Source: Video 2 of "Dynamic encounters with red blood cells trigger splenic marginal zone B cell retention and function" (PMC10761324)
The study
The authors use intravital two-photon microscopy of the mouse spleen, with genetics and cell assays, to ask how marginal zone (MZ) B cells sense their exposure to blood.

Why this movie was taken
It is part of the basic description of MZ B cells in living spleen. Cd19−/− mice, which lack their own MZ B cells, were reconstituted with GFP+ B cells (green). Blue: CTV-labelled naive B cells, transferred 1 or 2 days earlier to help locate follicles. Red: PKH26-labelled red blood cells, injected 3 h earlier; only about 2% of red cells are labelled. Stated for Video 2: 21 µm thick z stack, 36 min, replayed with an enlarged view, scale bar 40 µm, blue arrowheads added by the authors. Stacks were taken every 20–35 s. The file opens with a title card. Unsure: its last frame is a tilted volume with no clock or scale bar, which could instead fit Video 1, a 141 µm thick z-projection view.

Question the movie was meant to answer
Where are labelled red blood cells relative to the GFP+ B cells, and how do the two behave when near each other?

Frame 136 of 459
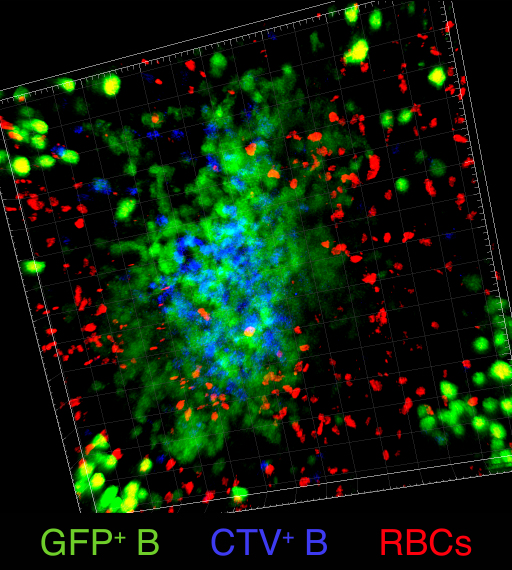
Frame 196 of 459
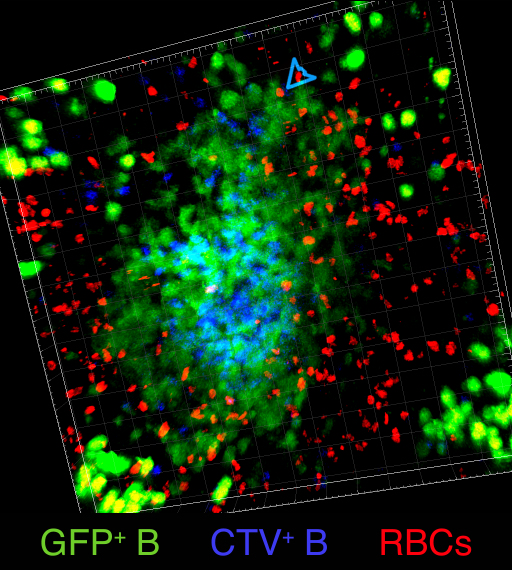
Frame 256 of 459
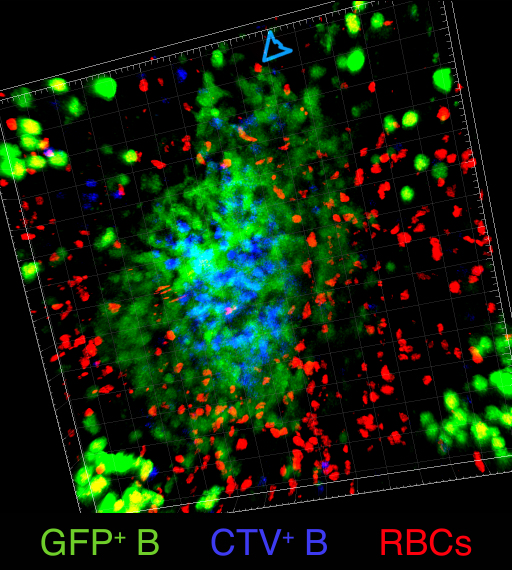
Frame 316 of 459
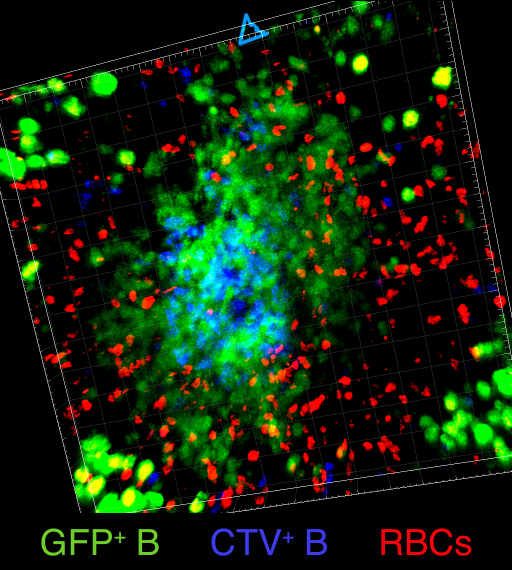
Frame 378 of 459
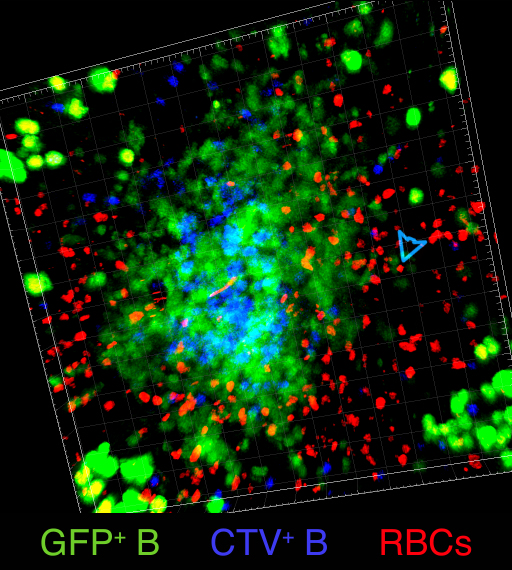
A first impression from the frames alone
Small red-labelled spot appears to creep through the follicle interior at a lymphocyte-like pace. Frames: in successive close-ups a small red or pink spot over the CTV+ core is present in nearly every sampled panel and shifts gradually in one direction, by roughly 15–20 µm in about 5 min, while the core keeps its place. That is far slower than the streaking or percolating red cells. Established: MZ B cells shuttle blood-borne antigen into follicles. Inference: the spot could be red-cell membrane label or a red cell carried by a motile cell, or cargo in a follicular macrophage. I linked it across sampled panels only, so continuity is not secure, and one panel (frame 288) is ambiguous.

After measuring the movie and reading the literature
Red-labelled speck lingers and shifts over a follicle
In one movie of living mouse spleen, one small speck carrying red-cell label stayed over the B-cell follicle for about 16 minutes, shifted about 16 micrometres in 5 minutes and then stayed put while changing shape; what carries it, and at what depth, was not shown.

What cannot be tested comes first. The carrier and the depth of this spot are not visible: the movie is a 21 um projection, the far-red channel is not shown, and no macrophage marker was used. "Inside the follicle" therefore means over its core.

The spot itself is real. Each stack is held for five file frames in the reader's window, so frames 236-316 are 17 stacks over 4.9 min. Followed further, it was found in 54 of 54 stacks, about 16 min. In 500 shuffles of stack order the longest track was 18, against 54, so a succession of passing red cells is a poor explanation. Copies of its path laid elsewhere met red in 22% of stacks at most, a weaker test because the real path was drawn to follow red.

It shifted about 16 um, 3.3 um/min, beyond a tissue drift of a few pixels, then moved only 8.7 um net in 11 min. "Lymphocyte-like pace" fits the first part only loosely. It was in several pieces in 11 of 54 stacks and ring-like in two. No GFP or CTV excess travels with it, but this is a weak negative. Its area matches ordinary red-pulp blobs, which keeps an intact red cell in play.

The Methods offer an ordinary source: macrophages that engulfed damaged PKH26+ red cells took up Texas Red dextran too, and bright far-red cells were filtered from the red channel. I infer debris in a phagocyte, perhaps an incompletely masked one, about 45% likely. Five other core tracks of 10 or more detections hardly moved, 1.3-6.2 um, as parked phagocytes would. Against this, 16 um is far for a parked cell, and the nearest parallel, parked macrophages with motile processes, is from lymph-node germinal centres. A lodged red cell (17%), carriage by an MZ B cell (12%) and a contaminating labelled leukocyte (12%) remain open.

The moving spot is 1 case in 1 movie. It did not repeat in 0 of 2 testable movies: Video 3 gave nothing beyond chance, though its segmentation merged cells, and Video 4 one near-stationary spot.

Fig. 1 and the passages read do not mention it. Searches found no live track of red-cell label in a spleen follicle; the nearest red-cell study is of fixed spleen. The original far-red channel and z planes would decide: far-red on the spot means phagocyte, a GFP outline at the same depth means MZ B cell.

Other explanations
1) Intact red cell lodged or slowly percolating, about 17%. For: same area as red-pulp blobs. Against: splits, ring form, return to one piece, though partial z sampling and fast scanning could distort a cell.
2) Red-cell material carried by a motile GFP+ MZ B cell, about 12%. For: MZ B cells shuttle (source text); 3.3 um/min is possible for a lymphocyte. Against: no co-moving GFP excess (weak in a projection), 11 min parked.
3) Dye-labelled contaminating leukocyte, about 12%. For: no GFP excess, changing shape. Against: small broken label; buffy coat was removed in the transfusion protocol, but the PKH26 labelling step was not found.
4) Another unlabelled carrier such as a T cell, about 5%.
5) Different red cells passing one small vessel, about 5%. Against: shuffle control. For: gaps at s37-s39 and s41-s42, and other red streaks do cross the core.
6) Noise, drift or bleed, about 4%. Against: checks.

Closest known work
Nearest: PMC7614509 (opened, passages): lymph-node germinal-centre macrophages stay put while processes chase dead-cell fragments; a fragment speed of 3.4 um/min is used in its model. Same: slow-moving fragments and motile processes in a follicle. Differs: lymph node, apoptotic B cells, no red cells. PMC10761324 (source, opened, passages): engulfed red-cell label in macrophages, treated as something to mask. PMC6250814 (opened, passages): dye-labelled KEL red cells co-localise with MZ B cells at 24 h in fixed spleen; no live follicle tracking. PMC5741619 and PMC3654440 (abstract only): MZ B-cell shuttling; splenic dendritic cells meeting blood-borne particles. Left as new: one unexplained live track of red-cell label over a spleen follicle.

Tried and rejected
Chance linking (shuffle; displaced copies, a check, partly circular); tissue drift (noisy by several px in the core); a GFP or CTV carrier by co-moving average (none seen, weak in a projection). The first Video 4 measurement segmented the clock and was discarded; a check redid it. Video 2 half-sampled still recovered the spot (27 and 23 detections against shuffle 95th percentiles 9 and 15), so coarse timing alone does not explain the Video 3 null, but its coarser pixels and merged blobs may. Scripts in checks failed on library versions. Joining the object to the s0-s36 spot is possible but unproved.

